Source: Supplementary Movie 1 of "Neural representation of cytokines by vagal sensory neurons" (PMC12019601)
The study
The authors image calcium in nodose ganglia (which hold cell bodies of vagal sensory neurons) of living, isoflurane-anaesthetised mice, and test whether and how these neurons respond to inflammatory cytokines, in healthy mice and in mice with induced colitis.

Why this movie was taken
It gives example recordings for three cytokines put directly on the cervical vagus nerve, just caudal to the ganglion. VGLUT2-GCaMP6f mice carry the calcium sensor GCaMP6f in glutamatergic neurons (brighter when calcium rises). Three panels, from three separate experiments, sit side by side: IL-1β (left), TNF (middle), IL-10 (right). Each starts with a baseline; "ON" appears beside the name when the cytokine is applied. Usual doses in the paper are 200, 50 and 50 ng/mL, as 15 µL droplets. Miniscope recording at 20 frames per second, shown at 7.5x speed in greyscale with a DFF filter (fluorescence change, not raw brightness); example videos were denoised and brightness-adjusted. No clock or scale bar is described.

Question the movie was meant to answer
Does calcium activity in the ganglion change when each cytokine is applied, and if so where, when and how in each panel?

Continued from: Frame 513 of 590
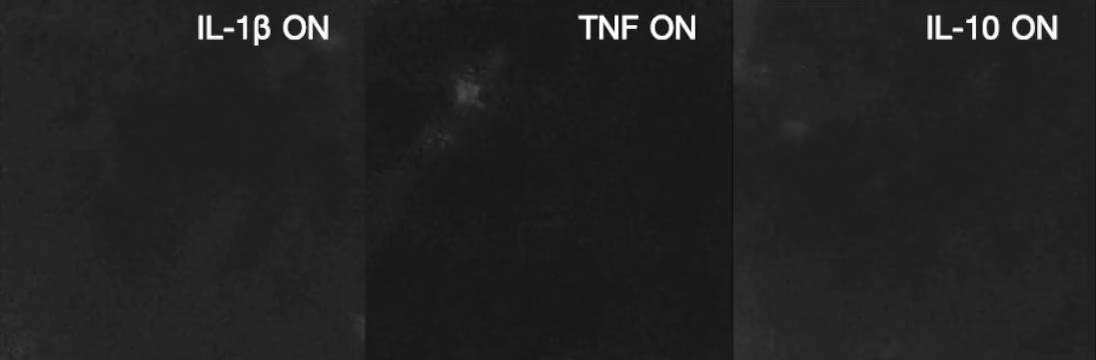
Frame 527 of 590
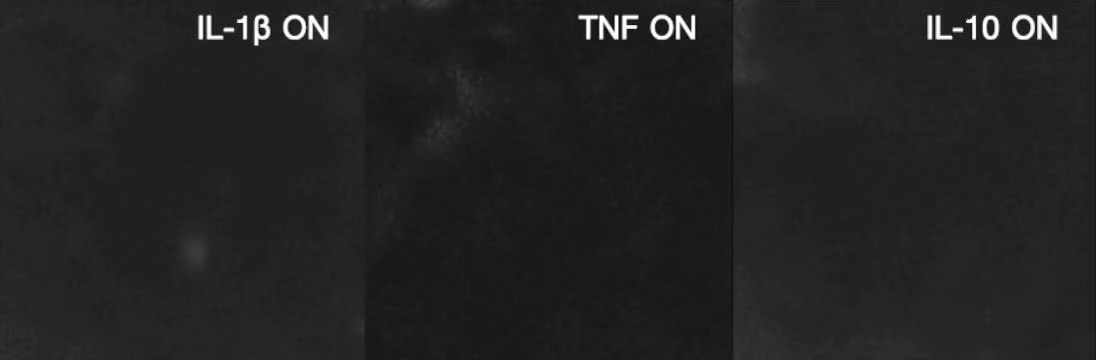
A vagal sensory neuron in the IL-1β ganglion starts a burst late in the interval: a soma-sized GCaMP6f signal appears from reference and is brighter in the next view, while a fainter one begins near the upper side at almost the same time. The tissue between stays smooth, so local calcium entry fits better than the earlier field-wide motion. This comes long after IL-1β application, so a delayed effect and ongoing organ-driven firing both remain possible. The upper-corner and side-margin signals meanwhile dim.

In the TNF ganglion, the neuron cut off by the upper margin brightens, holds its calcium for several views and begins to clear it, as it has done repeatedly since "ON". A faint soma-sized signal beside the band comes and goes with it. The band's upper plateau loses its signal smoothly through the interval and breaks back into grain. Such a decay fits one neuron clearing calcium, although its irregular outline and a brief brightening of the lower patch keep that uncertain.

The faint IL-10 spot, at a site that flashed in baseline, soon disappears, leaving at most a short burst and no sustained response.

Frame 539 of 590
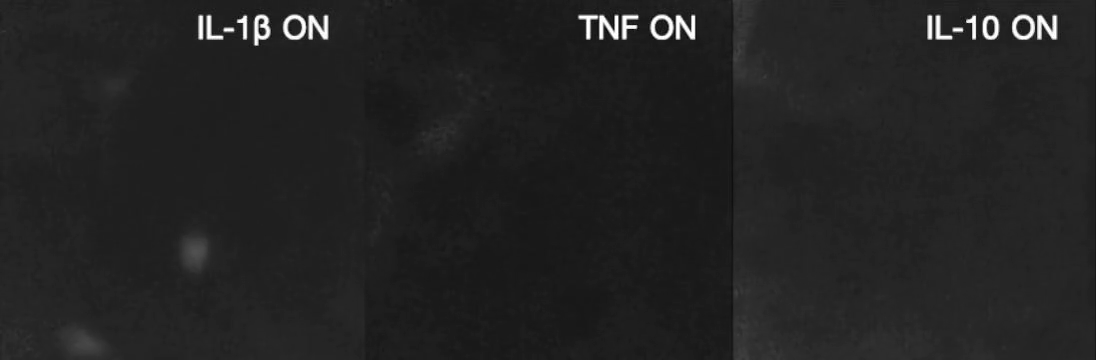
The IL-1β ganglion now shows its clearest overlapping activity so far, with two neurons and probably a third holding raised calcium together. The soma that had begun its burst brightens further, then stays high to the end, and the fainter upper-side signal strengthens with it. A GCaMP6f plateau lasting probably several seconds suggests continued firing, with calcium entry balancing clearance. A few frames behind them, another soma emerges at the lower margin and keeps strengthening, so that all three crest almost together.

The three are well separated, and the tissue between them shows none of the paired light and dark texture seen earlier, so calcium entry fits better than motion. Their close timing could reflect shared organ input, perhaps even after the recent movement, or a delayed IL-1β effect on a small subset; one coincidence cannot separate these.

In the TNF ganglion, the upper-margin neuron finishes clearing its calcium and the grainy band weakens, with only a faint flicker from one upper cell. The IL-10 ganglion shows only faint edge flicker.

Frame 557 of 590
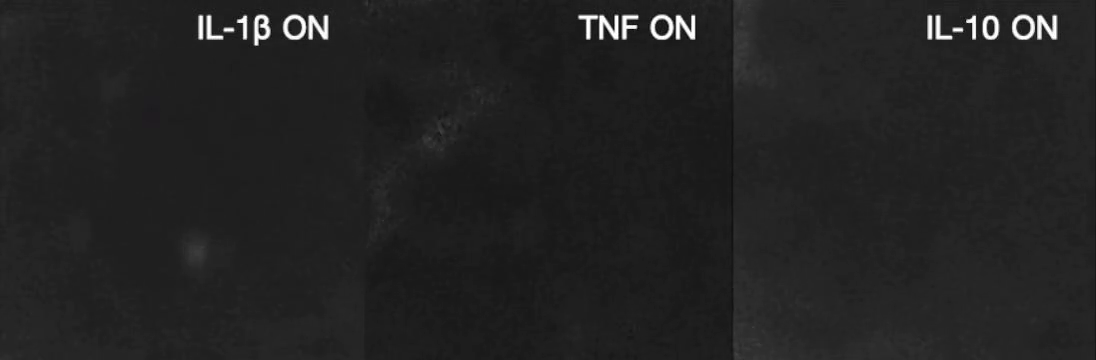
The overlapping activity in the IL-1β ganglion breaks up as its neurons clear their calcium. The lower-margin soma goes first, holding its GCaMP6f signal briefly and then losing most of it over several frames, which suggests that firing stopped rather sharply, although a cell cut off by the margin could also slip partly out of view. The brighter soma dims smoothly in place and is still above reference at the end, and the faint upper-side signal declines alongside it, both reaching about half their peak as the interval closes. Such similar endings, after nearly simultaneous crests, keep a common input possible for these two, while the earlier fall of the lower cell shows that the three are not locked together. The late overlap does not become lasting IL-1β recruitment. A very faint, blurred spot slowly emerges beside the brighter soma, perhaps a deeper cell, but it is barely above background.

In the TNF ganglion, the upper-margin neuron fires another, weaker burst and clears. The band and a patch at the side margin regain their grain together without soma outlines, favouring motion, scatter or blood flow. The IL-10 ganglion shows only edge flicker.

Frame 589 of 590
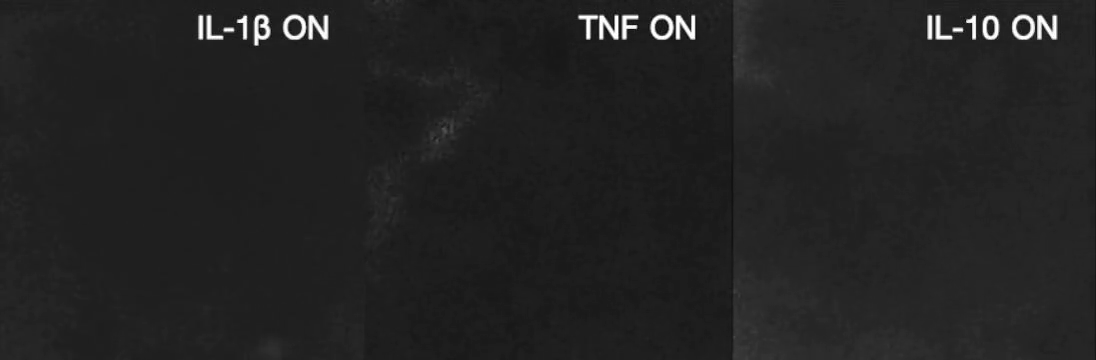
The last IL-1β burst ends, and the movie closes with all three ganglia back to sparse, single-cell firing. The brighter IL-1β soma dims smoothly to reference early on, as expected when a neuron stops firing and clears its remaining calcium. Only a faint signal near the bottom margin appears at the end, apart from the margin neuron that fired there repeatedly.

In the TNF ganglion, weak signals come and go at neighbouring upper-edge sites. A separate soma far across from the grainy band, active several times since "ON", then brightens briefly and is gone by the last view, continuing the staggered pattern. The band changes shape without a stable soma outline, so it still cannot be counted as neuronal activity. The IL-10 ganglion shows only edge flicker.

Over the whole movie, a few neurons fire after each cytokine: late, nearly synchronous overlap under IL-1β, many repeated bursts in a few cells under TNF, and three strong single bursts in different cells under IL-10. No ganglion shows visible mass activation, although ΔF/F with a short reference could hide slow, steady rises. A selective effect on small subsets remains possible; showing it would need each neuron's activity compared with its baseline and a vehicle control.

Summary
The nodose ganglion houses vagal sensory neurons that relay organ signals to the brainstem. Spikes reaching a soma let calcium in, so GCaMP6f brightens, then fades as calcium is cleared. There is no clock, so times are frame numbers.

Before application (frames 1-177), TNF-ganglion neurons already fired singly, including one upper-edge cell several times and a strong oval soma near 135. The IL-1β ganglion showed transient dark spots and two weak rises (48-67, 164-174); the IL-10 ganglion showed brief flashes at two edge sites (14, 29, 77). "ON" faded in from about 178.

In the IL-1β ganglion, two previously dark spots brightened (190-223), single cells fired later, and two or probably three overlapped around 526-560. Field-wide texture from 485 to about 505 was probably tissue movement. In the TNF ganglion, a few cells burst again and again. In the IL-10 ganglion, three different somata each fired one strong burst (238, 334, 470). Every clear burst ended, and no ganglion showed mass activation.

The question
Partly. Calcium activity follows each application as brief events in scattered somata. After TNF, the extreme-margin neuron fires about a dozen bursts, against one in baseline, and a soma far from the grainy band fires six (271-465), against none; yet the upper-edge cell most active in baseline falls almost silent after about 220 and the oval soma never fires again. Activity therefore shifts between cells rather than simply rising. After IL-1β, clear bursts (190, 327, 450, 539) exceed the two weak baseline rises. After IL-10, three cells silent in baseline fire once each, and both baseline-active edge sites also fire again. The post-application period is more than twice as long as baseline, each panel is one recording and there is no vehicle panel, so causation, response strength and cytokine differences cannot be judged. Baseline firing without cytokine also appears in both panels, control and colitis, of the paper's second movie. In addition, a ΔF/F filter with a short running reference, like the 5-second one in an earlier pipeline for this preparation [PMC10790314], would hide slow or steady calcium rises.

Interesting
1. Dark spots precede bursts at the same site in the IL-1β ganglion (176-184, then 196-206) and in TNF-ganglion cells (87, then 90). Neurons might pause before bursting, but a running reference raised by the coming burst can draw such dips; one spot (38-72) had no burst at all. Confidence that they show inhibition is low. Test with raw fluorescence, a calcium-insensitive marker and electrophysiology.

2. The far TNF soma's six bursts come every 32-36 frames, roughly 8-11 s of real time if the file plays at 24-30 frames per second. TNF could unmask an intrinsic rhythm, or a slow gut or airway rhythm could drive the cell; breathing in this preparation, held at 100-150 per minute [PMC10790314], is too fast for one burst per breath. The regularity is fairly certain; its cause is not. Test with longer baselines, vehicle, TNF receptor blockade and gut-pressure recordings.

3. The IL-1β ganglion's late overlap (526-560) follows the field-wide movement (from 485). Two somata and a fainter site crest within about two frames of each other (539-541), which suggests a shared input. The movement might have excited mechanosensory neurons, or a delayed IL-1β effect might coincide. Confidence in a link is low. Test by recording respiration and swallowing, aligning many movements with motion-corrected calcium traces, and cutting the nerve caudal to the application site.

